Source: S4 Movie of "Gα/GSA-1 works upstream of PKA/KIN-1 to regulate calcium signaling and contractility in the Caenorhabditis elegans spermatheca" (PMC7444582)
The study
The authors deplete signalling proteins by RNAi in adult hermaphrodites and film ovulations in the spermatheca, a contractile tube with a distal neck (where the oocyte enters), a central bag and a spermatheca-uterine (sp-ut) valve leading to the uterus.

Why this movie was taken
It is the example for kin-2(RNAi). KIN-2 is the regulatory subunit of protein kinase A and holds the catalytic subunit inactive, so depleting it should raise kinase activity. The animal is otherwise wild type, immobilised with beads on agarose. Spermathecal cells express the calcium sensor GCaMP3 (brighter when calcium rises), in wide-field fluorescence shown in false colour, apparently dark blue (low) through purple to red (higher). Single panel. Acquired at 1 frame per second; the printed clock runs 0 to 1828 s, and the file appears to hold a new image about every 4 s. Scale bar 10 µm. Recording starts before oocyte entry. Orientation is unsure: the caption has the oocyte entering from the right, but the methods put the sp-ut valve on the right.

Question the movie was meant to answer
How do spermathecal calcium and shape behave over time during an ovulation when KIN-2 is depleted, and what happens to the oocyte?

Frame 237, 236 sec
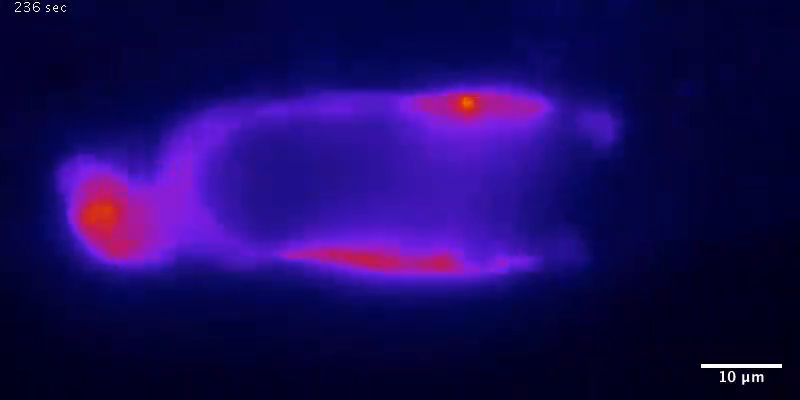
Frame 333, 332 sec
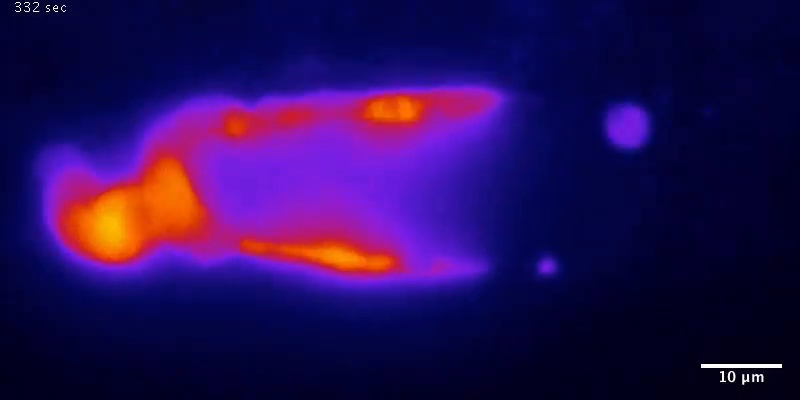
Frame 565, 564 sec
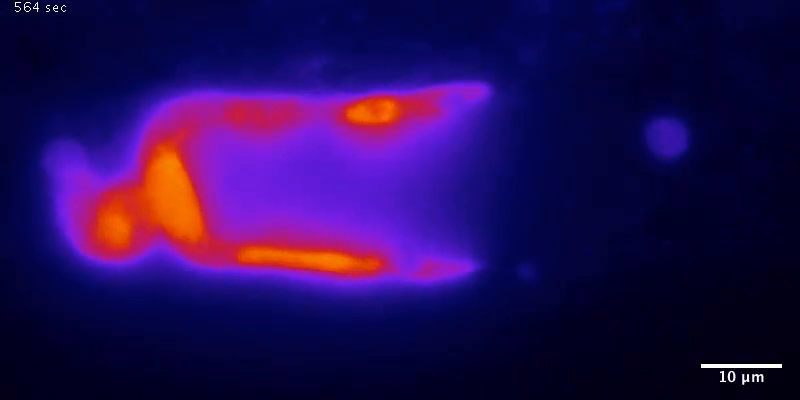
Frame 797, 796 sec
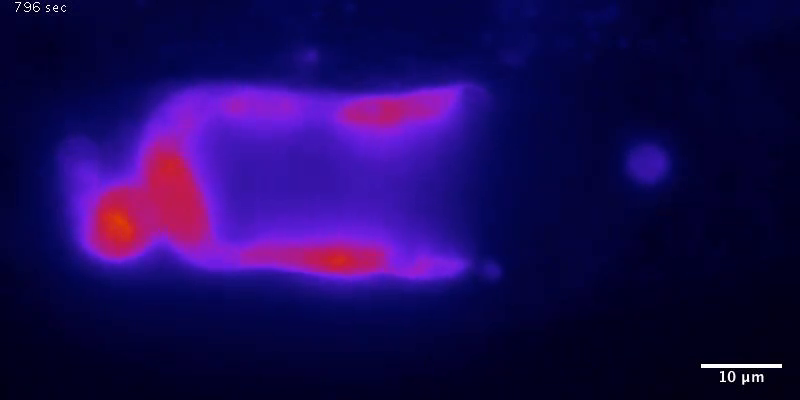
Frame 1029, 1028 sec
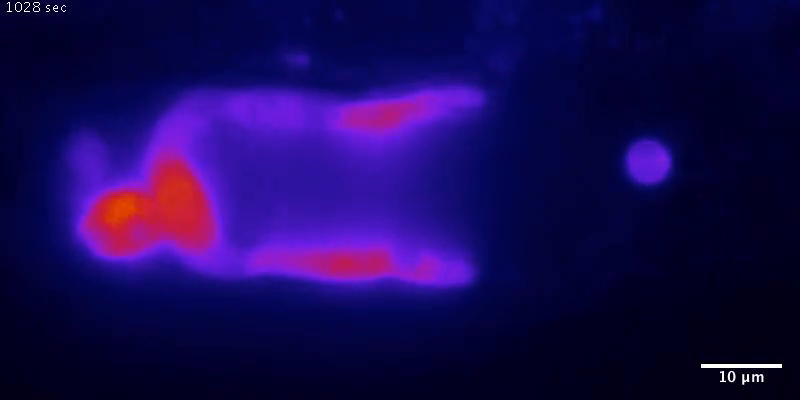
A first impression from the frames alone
A detached valve-side body fires its own calcium pulses for over 20 minutes. Seen: the body leaves the bag wall by about 212-236 s. It then brightens alone near 336 and 512 s, at 1020-1208 s, strongly at 1340 and 1372-1384 s, and at 1700 s, when it goes from dim to as bright as the neck bulb within 4 s at nearly constant width while the bag flanks stay flat. Known: spermathecal cells normally relay calcium through gap junctions. Inference: it is a living GCaMP-positive cell, or part of the valve, with its own oscillator and no effective coupling to the bag. Even at its brightest no arc joins it to the smaller opposite body, and the two are very unequal and lie at different distances from the wall. A symmetric valve ring cut in section does not explain that well; a rounded single cell or a strongly tilted or torn ring would.

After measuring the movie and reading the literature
A shed body, probably valve cell, pulses alone
In one worm whose sperm-storage valve opened but failed to release the embryo, a round body left beyond the opening, probably a cell of the valve, flashed about 16 times over 23 minutes on an irregular schedule that did not follow the tissue it came from.

What cannot be settled comes first. This is one body in one worm, with no cell marker, no coupling test and no control shed body recorded for comparable time. Identity, mechanism and any role of kin-2 are untested.

What is seen is firm. When the spermatheca of this kin-2(RNAi) worm opens toward the uterus, a knob at the valve end is left behind and becomes a sharp round disc about 5.2 µm across. The bag draws back until the disc lies 14-26 µm away with no visible link. From 336 to 1740 s it brightens in 16 detected peaks, roughly 2-7 times its quiet level, in clusters separated by minutes of silence.

Focus does not explain this: width is the same at peaks and at rest. Nor does the disc follow the bag. Correlations at every lag tried stay below a time-shift null, while the same test finds bag regions coupled to each other at r = 0.6-0.7. Of 14 peaks compared directly, 10 had no flank rise; 4 did, mostly early ones. The observation is confirmed, except that separation is clear only from about 253-269 s and the first reader missed several pulses.

What is it? Control movie S1 also sheds GCaMP-positive bodies, two joined by a thread, as the embryo leaves. A review states that core cells plugging the valve are pushed out at the first ovulation, and this laboratory preferred first ovulations. An expelled, living core cell fits best, at about 55%. A tilted valve ring cut twice is the main rival: the smaller body is nearly flat through most large pulses tested, but in one window the two co-vary weakly (r = 0.56).

That uncoupled spermathecal cells pulse alone is already known from inx-12(RNAi). The source paper appears to plot this body as an unlabelled broken line in one of seven kin-2 kymograms (S4 Fig D) and does not mention it in the passages read. Several figures, including S2, Fig 4, S7 and S8, were not opened. Six searches found no report of calcium in an expelled valve cell.

The source says PLC-1 is absent from the valve, yet earlier work finds the valve entry pulse lost in plc-1 mutants, so no calcium source can be argued here. A core-cell reporter, filmed through long control and kin-2(RNAi) first ovulations, would decide identity and cause.

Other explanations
1. Open valve ring (sujn) seen as two cuts and pulsing independently of the bag (about 30%). For: two bodies near opposite wall tips; valve is a four-cell syncytium; weak co-variation of the two bodies at 1072-1200 s (r=0.56) and around 336 s. Against: the smaller body is nearly flat through the 448, 512, 1096 and 1588-1648 s pulses, unequal distances, no arc at high gain. Calcium need not spread evenly in a syncytium, so not fatal.
2. Uterine cell, or fragment of a bag or valve cell (about 12%). For: lies beyond the valve. Against: traced back to the bag knob, with tracking gaps; pulses over 23 min favour an intact cell.
3. Focus, drift, display or splice artefact (about 3%). Against: constant width and sharpness, no identical adjacent frames, bag flat at most pulses.
4. Dying cell with irregular calcium: overlaps with the best explanation, not excluded. Its quiet level falls from about 25 to 13, but the bag dims too, so bleaching fits as well.
Caused by kin-2 depletion: cannot tell.

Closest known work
PMC3650001 (opened, passages), nearest: inx-12(RNAi) spermathecal cells (n=4 animals) pulse asynchronously; valve pulses at oocyte entry and after exit. Same: uncoupled GCaMP cells pulse alone. Differs: cells stay in the tissue. It also reports that plc-1(rx1) lacks the valve entry pulse.
PMC6473838 (opened, passages): valve is a donut-shaped syncytium; core cells plug it and are pushed out at first ovulation; gap junctions join valve, spermatheca and uterus. Likely source of the body; no calcium from an expelled cell in the passages read.
PMC7444582 (source, opened): gsa-1 or kin-1 loss gives sustained high valve calcium and loss of bag-valve coordination; here discrete pulses with the opposite perturbation.
PMC12645292 (opened, passages): bag-valve coordination disrupted in goa-1(lf) and gsa-1(gf); no detached body in passages read.
PMC8569451 (abstract only): reporter restricted to sujc within the somatic gonad.
What is left as new: one example of a shed, probably valve-derived body pulsing for over 20 min without following the bag. Six searches found no such report.

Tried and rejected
Focus or size change (rejected). Fixed-lag coupling to the bag (none above shift null; 4 of 14 pulses still coincide with a flank rise). Shared pulsing of the two bodies: not supported for most pulses tested, but not fully excluded (r=0.56 in one of two tracked windows). Small-body tracker lost it at 268-300 and 404-500 s; 424-524 s remeasured by boxed blob search. The first small-body trace used a wrong window and was discarded. S1 tracker lost the shed body after about 380 s; a brief jump at about 355 s (to 71 from about 46) was not followed up and may be a tracking error. S2, S3 and S5 viewed as sheets only.

